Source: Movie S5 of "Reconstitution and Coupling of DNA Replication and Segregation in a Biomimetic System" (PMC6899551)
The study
The authors rebuild, from purified parts, the ParMRC DNA segregation system of the bacterial plasmid R1. ParM is an actin-like ATPase that forms filaments, parC is the centromere-like DNA sequence, and ParR is the adapter protein that binds parC. Streptavidin beads of about 300–350 nm, coated with Cy3-labelled parC DNA, stand in for the DNA cargo. There are no living cells.

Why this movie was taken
It is one of several tests of the system in small enclosed spaces. The mix (5 µM ParM, 250 nM ParR, 14 pM parC beads, started with 10 mM ATP) is trapped in a microfluidic PDMS channel coated with BSA. Only the Alexa488-ParM channel is shown (green; part of the ParM is labelled); ParR is unlabelled and the Cy3 on the beads is not imaged. Widefield fluorescence, single panel, 20 s per frame, 31 frames in the file. The time since ATP addition is not given. Scale bar 10 µm.

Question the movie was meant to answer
How do ParM and the parC-coated beads behave over time when confined in a channel?

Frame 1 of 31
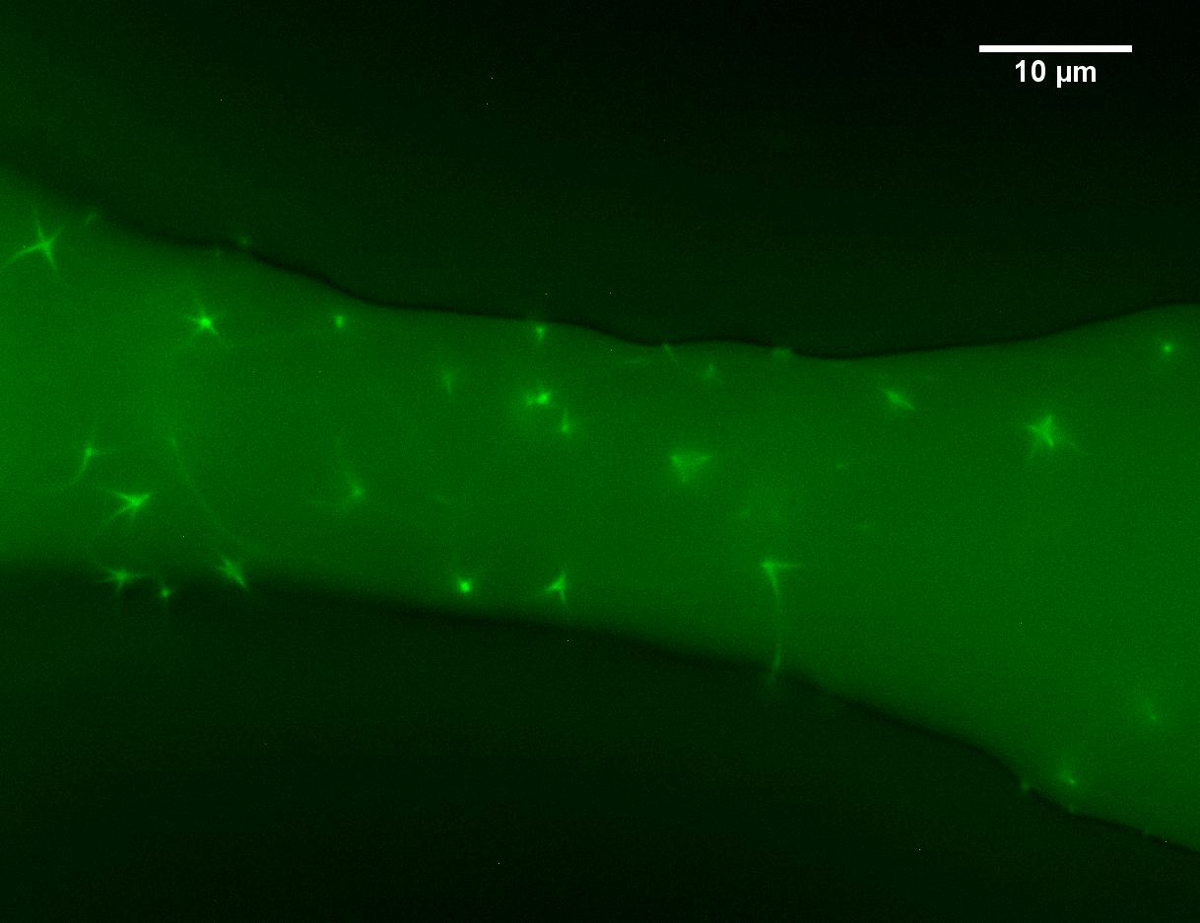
ParM is polymerising from the parC beads, and the channel already holds many small asters. In plasmid R1, ParR bound to parC grips one end of an actin-like ParM filament, where ATP-bound subunits add while the DNA stays attached. Other work shows that free filaments are dynamically unstable: they collapse after ATP hydrolysis unless their ends are protected. Filaments from two cargoes can pair antiparallel, which stabilises both ends, so the growing spindle pushes the DNAs apart [PMC3794156]. Here the beads are the cargo, and the channel walls test what growing filaments do when space runs out.

Labelled ParM radiates as short rays, mostly 1–3 µm long, from compact foci that probably each hold one or a few beads; the beads themselves are not imaged. Some foci show no clear arms, perhaps because their filaments are short or point out of focus. A few longer, faint strands, up to about 10 µm, already bend, including one running from an aster to the lower wall. These are probably bundles, and some may be early bead-to-bead links. The even glow filling the channel, which is about 19 µm wide at its neck and widens to 35 µm at one end, is ParM in solution, as monomers or unresolved short filaments, so a large pool still appears available for growth. No network spans the channel yet.

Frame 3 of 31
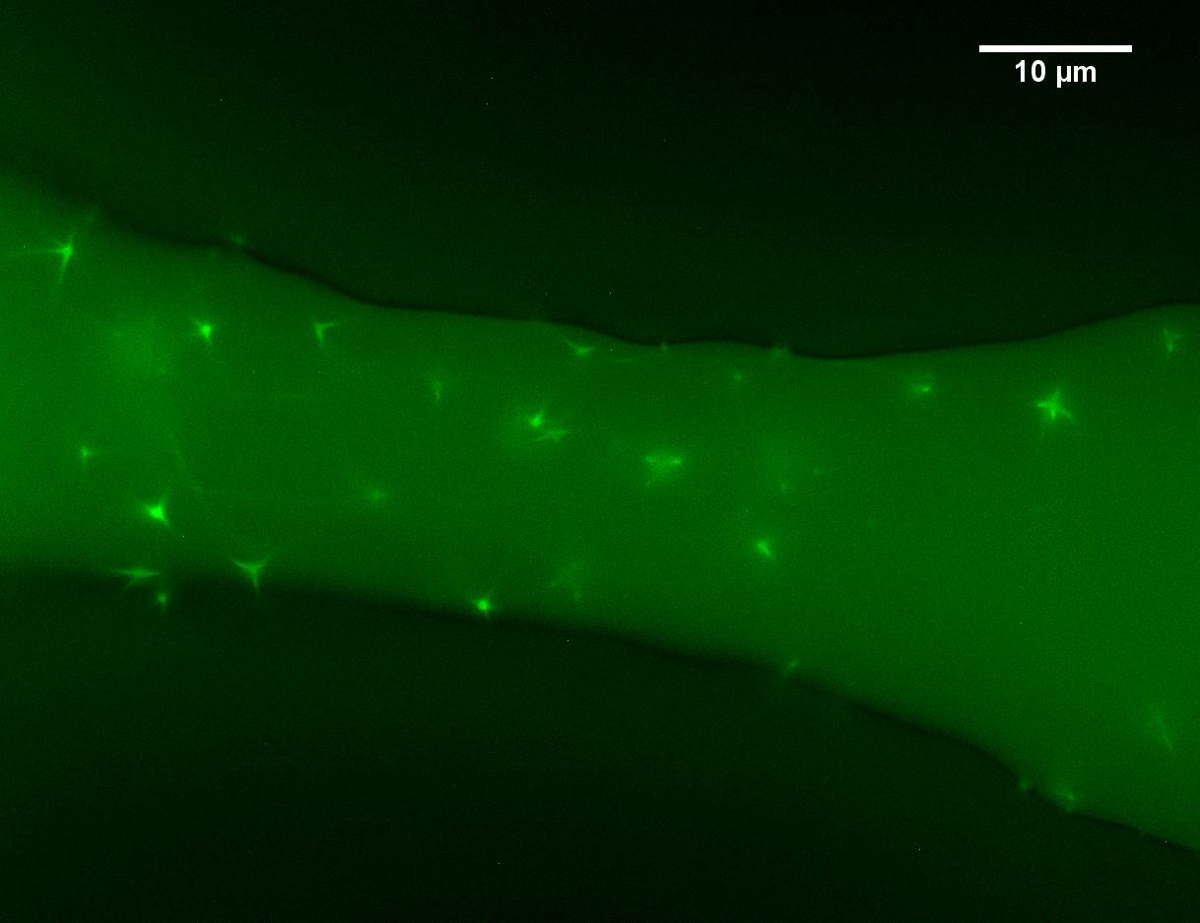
Over these 40 s the ParM asters keep changing while their centres mostly persist, and there is no steady sign of spindle elongation. Most foci shift only 1–2 µm, in different directions, so channel flow does not carry them together. A bare bead this small would wander several micrometres in plain buffer, so filament arms, unseen contacts or a viscous medium probably restrain them.

The roughly 7 µm strand between one aster and the lower wall disappears within 20 s, yet foci remain at both ends. If it was a link, it probably broke and depolymerised, though it may have swung out of focus. Its loss argues against a stable spindle there. Other arms appear and vanish just as quickly, consistent with dynamic instability or tumbling. Two mid-channel asters close from about 2.5 to 1–1.5 µm; their filaments could now meet, but pairing is not shown. One faint curved strand persists.

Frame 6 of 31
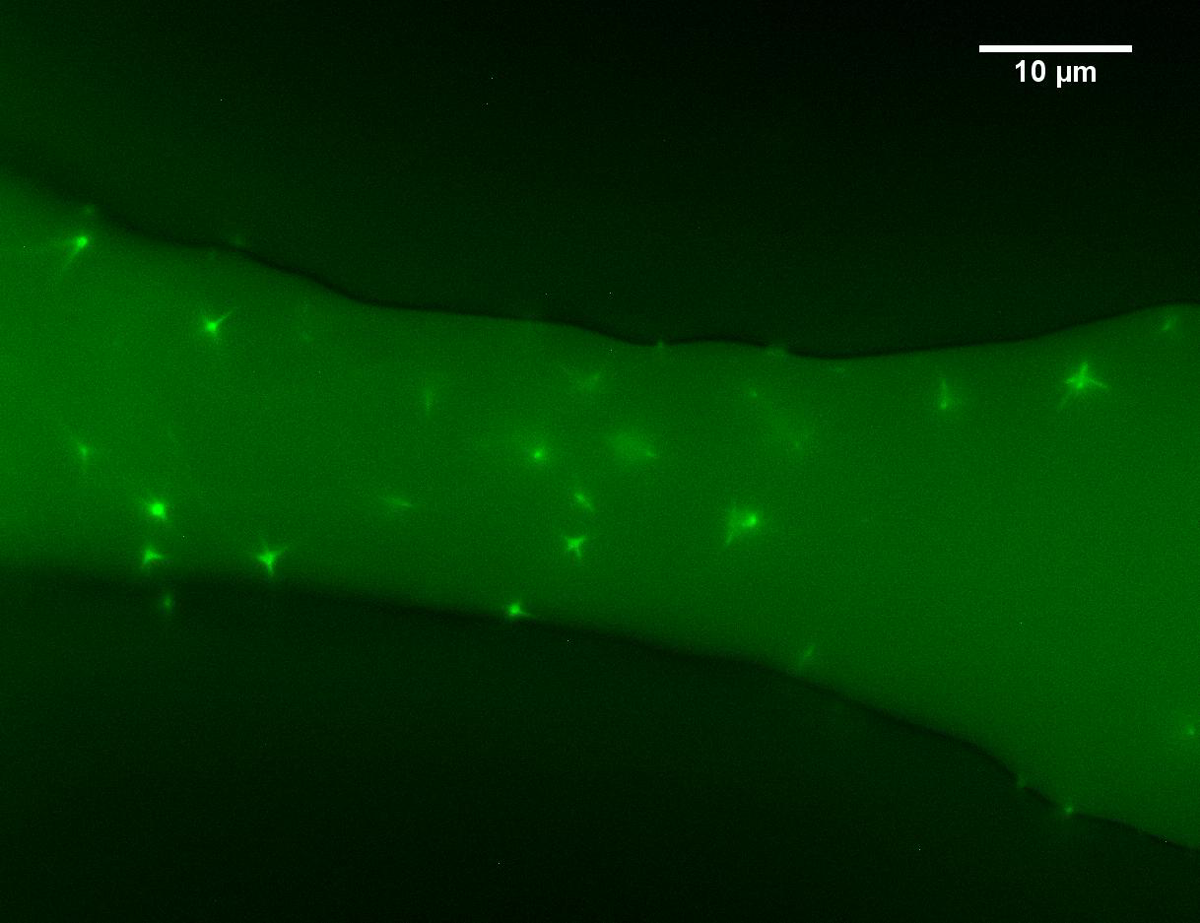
ParM arms keep growing and shrinking on the asters, and one now looks like it is pushing against the channel wall. An arm runs from an aster near the upper wall back to that wall; over 40 s it bows into an arc about 6 µm long as the aster moves roughly 2 µm inward. A bundle adding subunits at its ParR-bound end, with its far tip blocked, should buckle and push its bead away like this. By the last frame the arc is lost and the aster blurs, so it either collapsed or left focus.

The two mid-channel asters that had approached now separate, from about 1.5 to 4 µm over 60 s. No ParM bundle spans the gap, so this is not a clear spindle; their arms may push each other apart, or they may simply diffuse. Another aster slides steadily about 2 µm along the lower wall. Several others drift the same way, so weak flow may contribute, although two central asters move oppositely.

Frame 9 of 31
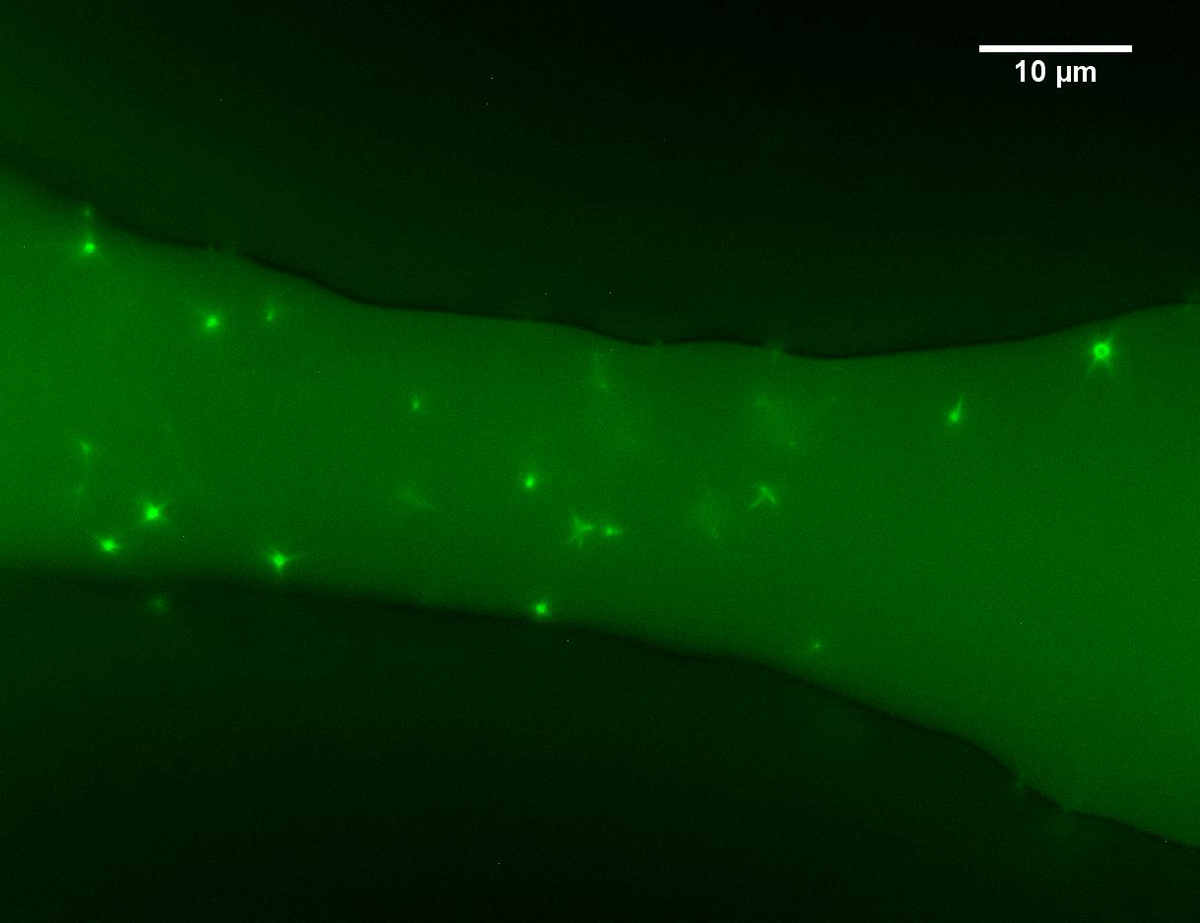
ParM asters keep remodelling their arms and changing partners, and the clearest case of two cargoes moving apart still lacks a resolved spindle. Where a single mid-channel aster stood, a compact bright focus and a blurred, probably out-of-focus armed body now separate steadily, from about 1 to 4 µm in 60 s. That is close to the few µm per minute known for ParM spindles in cells, but no bundle is resolved across the gap, so mutual pushing by arms or simple drift remains possible.

The mid-channel pair that had moved apart keeps opening, from about 4 to 6 µm, also without a visible bundle. Its smaller member meanwhile comes within 1.5–2 µm of a third, armed aster and swings about a quarter circle around it, so leaving one partner carries this cargo to another. Near the lower wall, another pair approaches to about 2 µm, then parts to 3.5 µm in the last 20 s.

The aster near the upper-left wall loses its long arms, either by depolymerisation or by tilting. The core of a large aster becomes a roughly 1 µm ring while keeping thin rays, perhaps a ParM-coated bead cluster or defocus. Solution ParM is not visibly depleted.

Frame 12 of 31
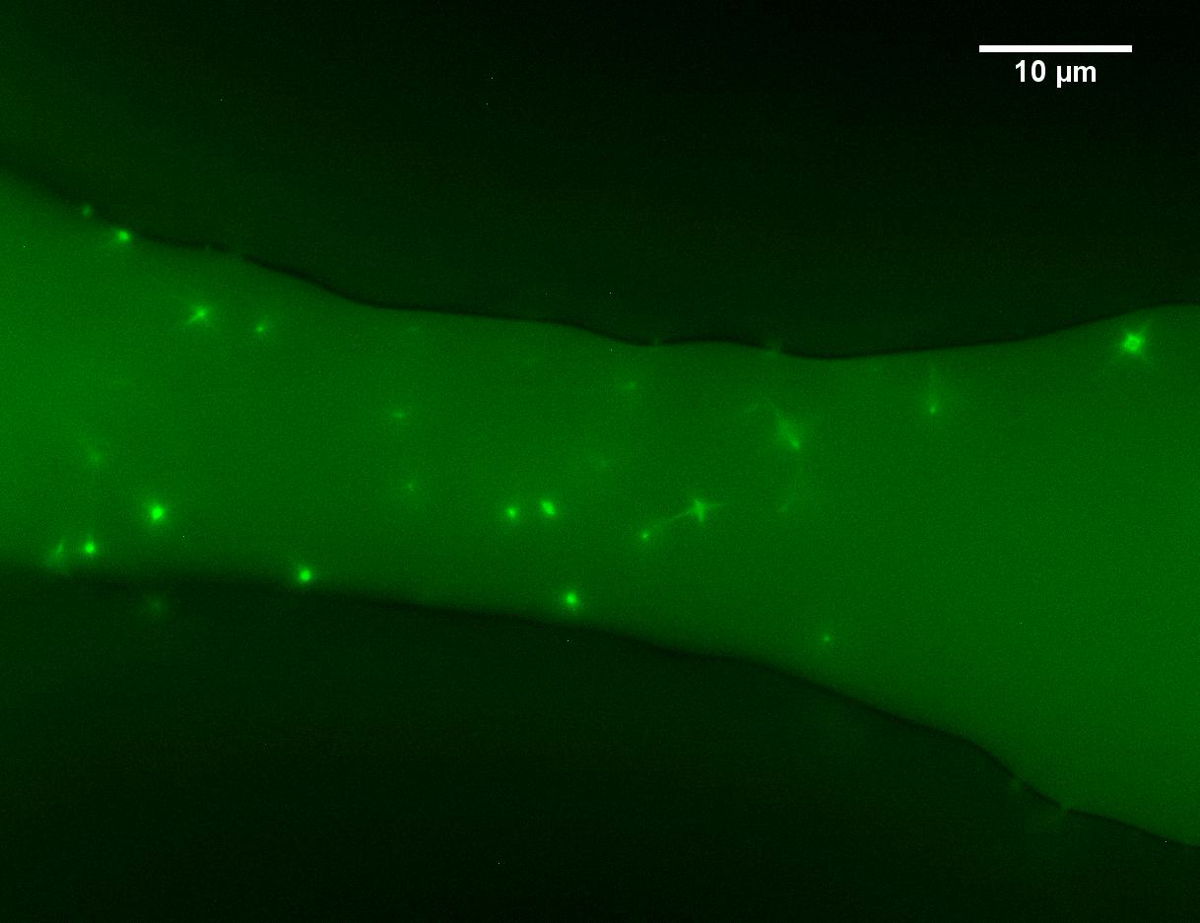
ParM now bridges mid-channel asters twice, each time to a different partner, and the first bridge lies between two cargoes that are moving apart. The two foci that had split from one aster probably keep separating, from about 4 to 6 µm in 60 s, exchanging focus as they go. Midway, the now sharp aster sends a curved strand, about 5–6 µm long, to its blurred partner. A bundle growing between two cargoes would look like this, but it is resolved in only one frame, so antiparallel pairing is not shown.

Twenty seconds later that strand is gone and a straight bundle reaches a small focus about 4 µm away on the other side. Such a switch fits dynamic instability with search and capture, though tilting could reveal or hide either arm. These two foci drew about 1 µm closer as the link appeared, so this bridge shows contact, not elongation. The small focus also moved from about 2 to 6.5 µm from its former partner in 60 s, without a visible bundle, so it may have been pushed from one aster toward the next. Meanwhile the former partner nears another focus.

A compact aster below the upper wall shows a new 3 µm arm within 20 s, by growth or tilting into focus. Several asters near the walls shift about 2 µm one way while others move back, so uniform flow is not the whole cause.

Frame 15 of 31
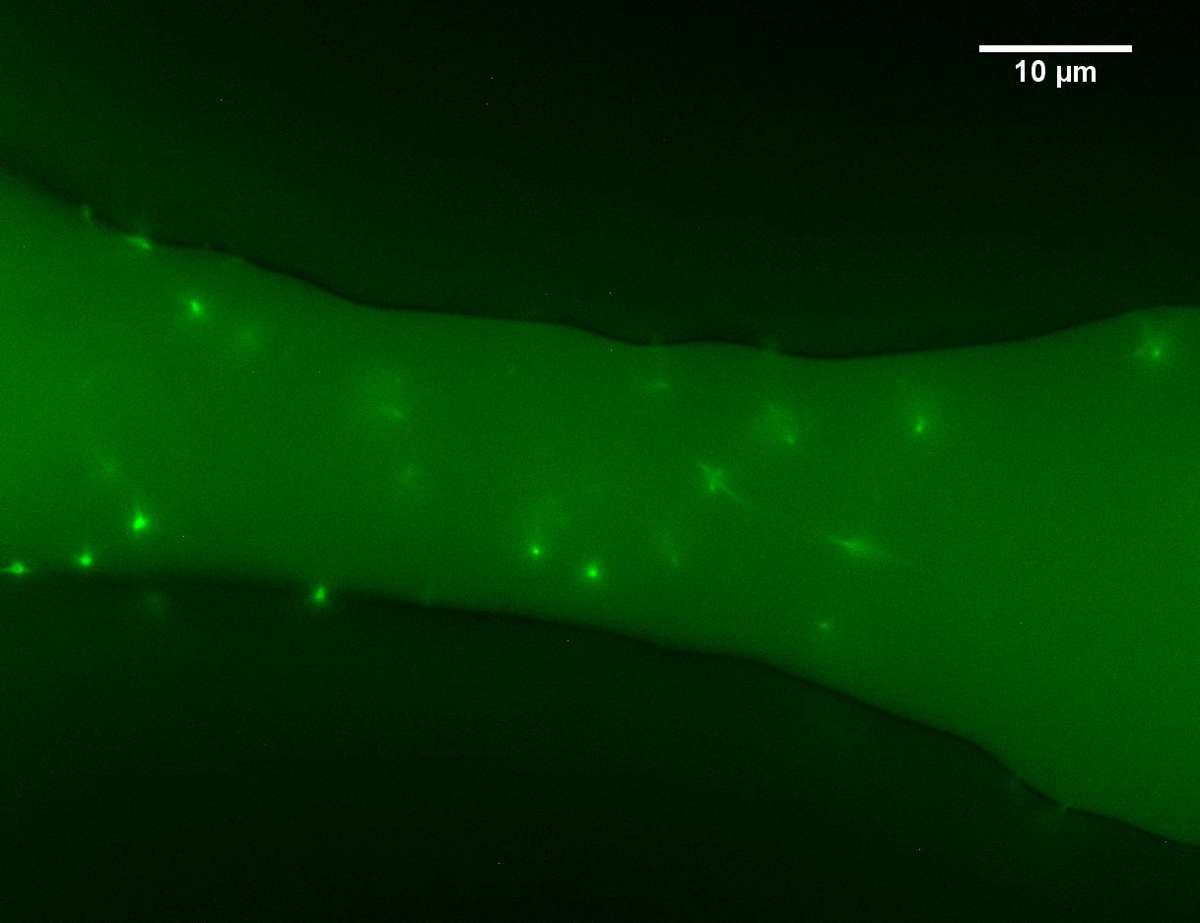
ParM's bridge to the small focus proves short-lived, while the cargoes on its other side keep separating. The bridge is gone within 20 s, and its two foci move from about 4 to more than 5 µm apart with no visible bundle. A stabilised antiparallel spindle should persist and lengthen between its cargoes, so this link more probably failed to pair, or broke and depolymerised, though tilting could hide it.

The larger aster then carries its clearest arm on the opposite side, toward the faint aster it had been leaving. That partner, probably the same cargo as before, comes into focus with three arms, then becomes a tapered body about 4 µm long. Their gap widens in every frame, from about 6 to 10 µm in 60 s, at roughly 4 µm per minute. No continuous bundle is resolved, but arms reach into the gap while the tapered aster's longest arm points away. Its single central focus suggests one cargo with bundled arms, perhaps one pole of a spindle, rather than a whole bipolar spindle.

At the left end of the lower wall, an aster slides about 3 µm along the boundary, briefly with an arm lying beside it, while another farther along that wall shifts the opposite way. These mixed directions argue against uniform flow; wall-guided arms and diffusion probably both contribute. Solution ParM still shows no obvious depletion.

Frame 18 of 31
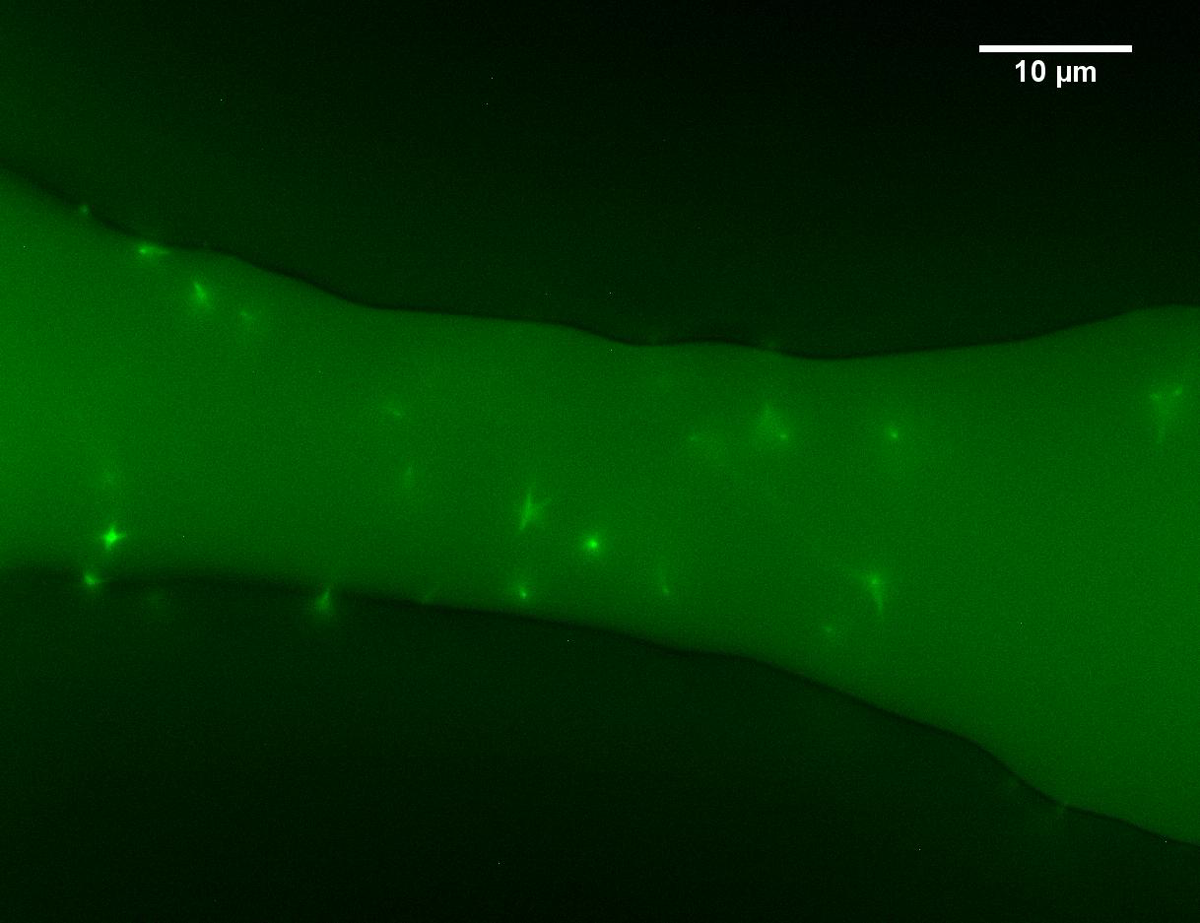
ParM now gives its best evidence of a working spindle. A thin, nearly straight bundle joins the star-shaped mid-channel aster to the tapered aster, two cargoes that were already parting. They are about 10 µm apart before it becomes visible, 12 µm when it appears, 13 µm 20 s later and nearly 15 µm at the end. This rate, about 4–5 µm per minute, is near the 5 µm per minute of the unconfined bipolar spindle in the paper's Movie S1. Most foci here shift only about 0.5 µm between frames, so diffusion alone is unlikely. ParR-bound ends probably add subunits while antiparallel filaments stay paired, although the pairing itself is not resolved.

By the last frame the link has faded to weak patches on the same line as the star aster blurs, so it may have left focus rather than depolymerised. The other aster's main arm points away from its partner, as outward arms also do on the poles of the unconfined spindle.

Two compact foci nearer the lower wall turn about each other at about 4 µm, then part to 5.5 µm in the last 20 s, without a visible bundle. An armed aster comes into focus beside them, probably from another depth.

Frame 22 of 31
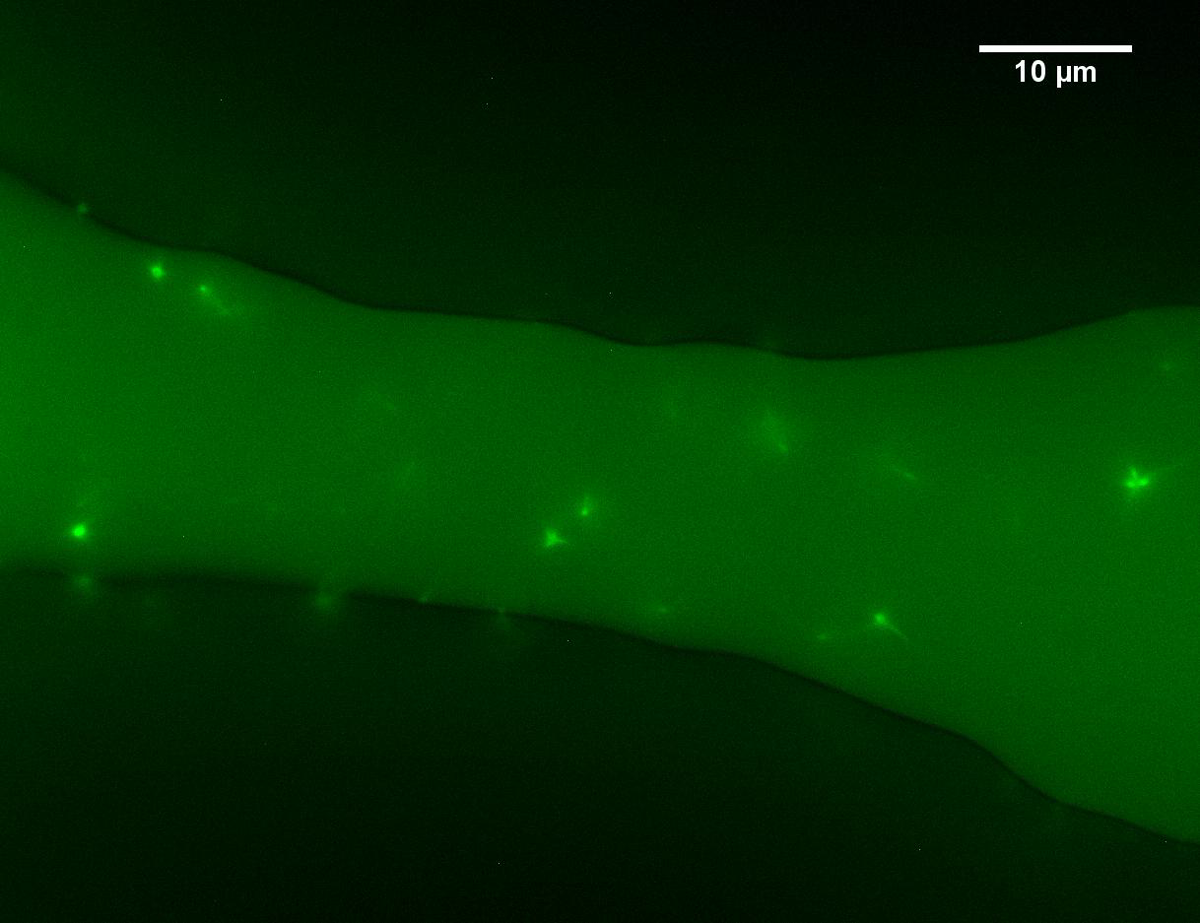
ParM is bringing cargoes into new local contacts, while the long spindle candidate fades without a clear break. Two armed mid-channel foci close from about 4.7 to 2.4 µm within 40 s, then stay 2.5–3 µm apart as their axis turns by about 70°. Their arms may have entangled or begun antiparallel pairing, but no bundle is resolved, and diffusion could also bring them together.

The star aster is now so blurred that its position is uncertain, but its gap to the tapered aster seems to widen beyond 16 µm. For two frames a strand about 4–5 µm long near the tapered aster still runs roughly parallel to their old axis, which fits a bundle leaving focus or a remnant of one that broke. The tapered aster then returns to focus with a clear arm and, by the last frame, a faint strand toward a small focus about 4 µm away. Their spacing has hardly changed, so this may be capture, but segregation is not shown.

Farther along, a spread, blurred aster is followed by a bright three-lobed one. If it is the same one, it may be several beads held by short ParM bundles. Near the upper wall, an aster loses its side arm and moves about 1.5 µm inward, while its neighbour shows a short strand to a small focus about 2 µm away.

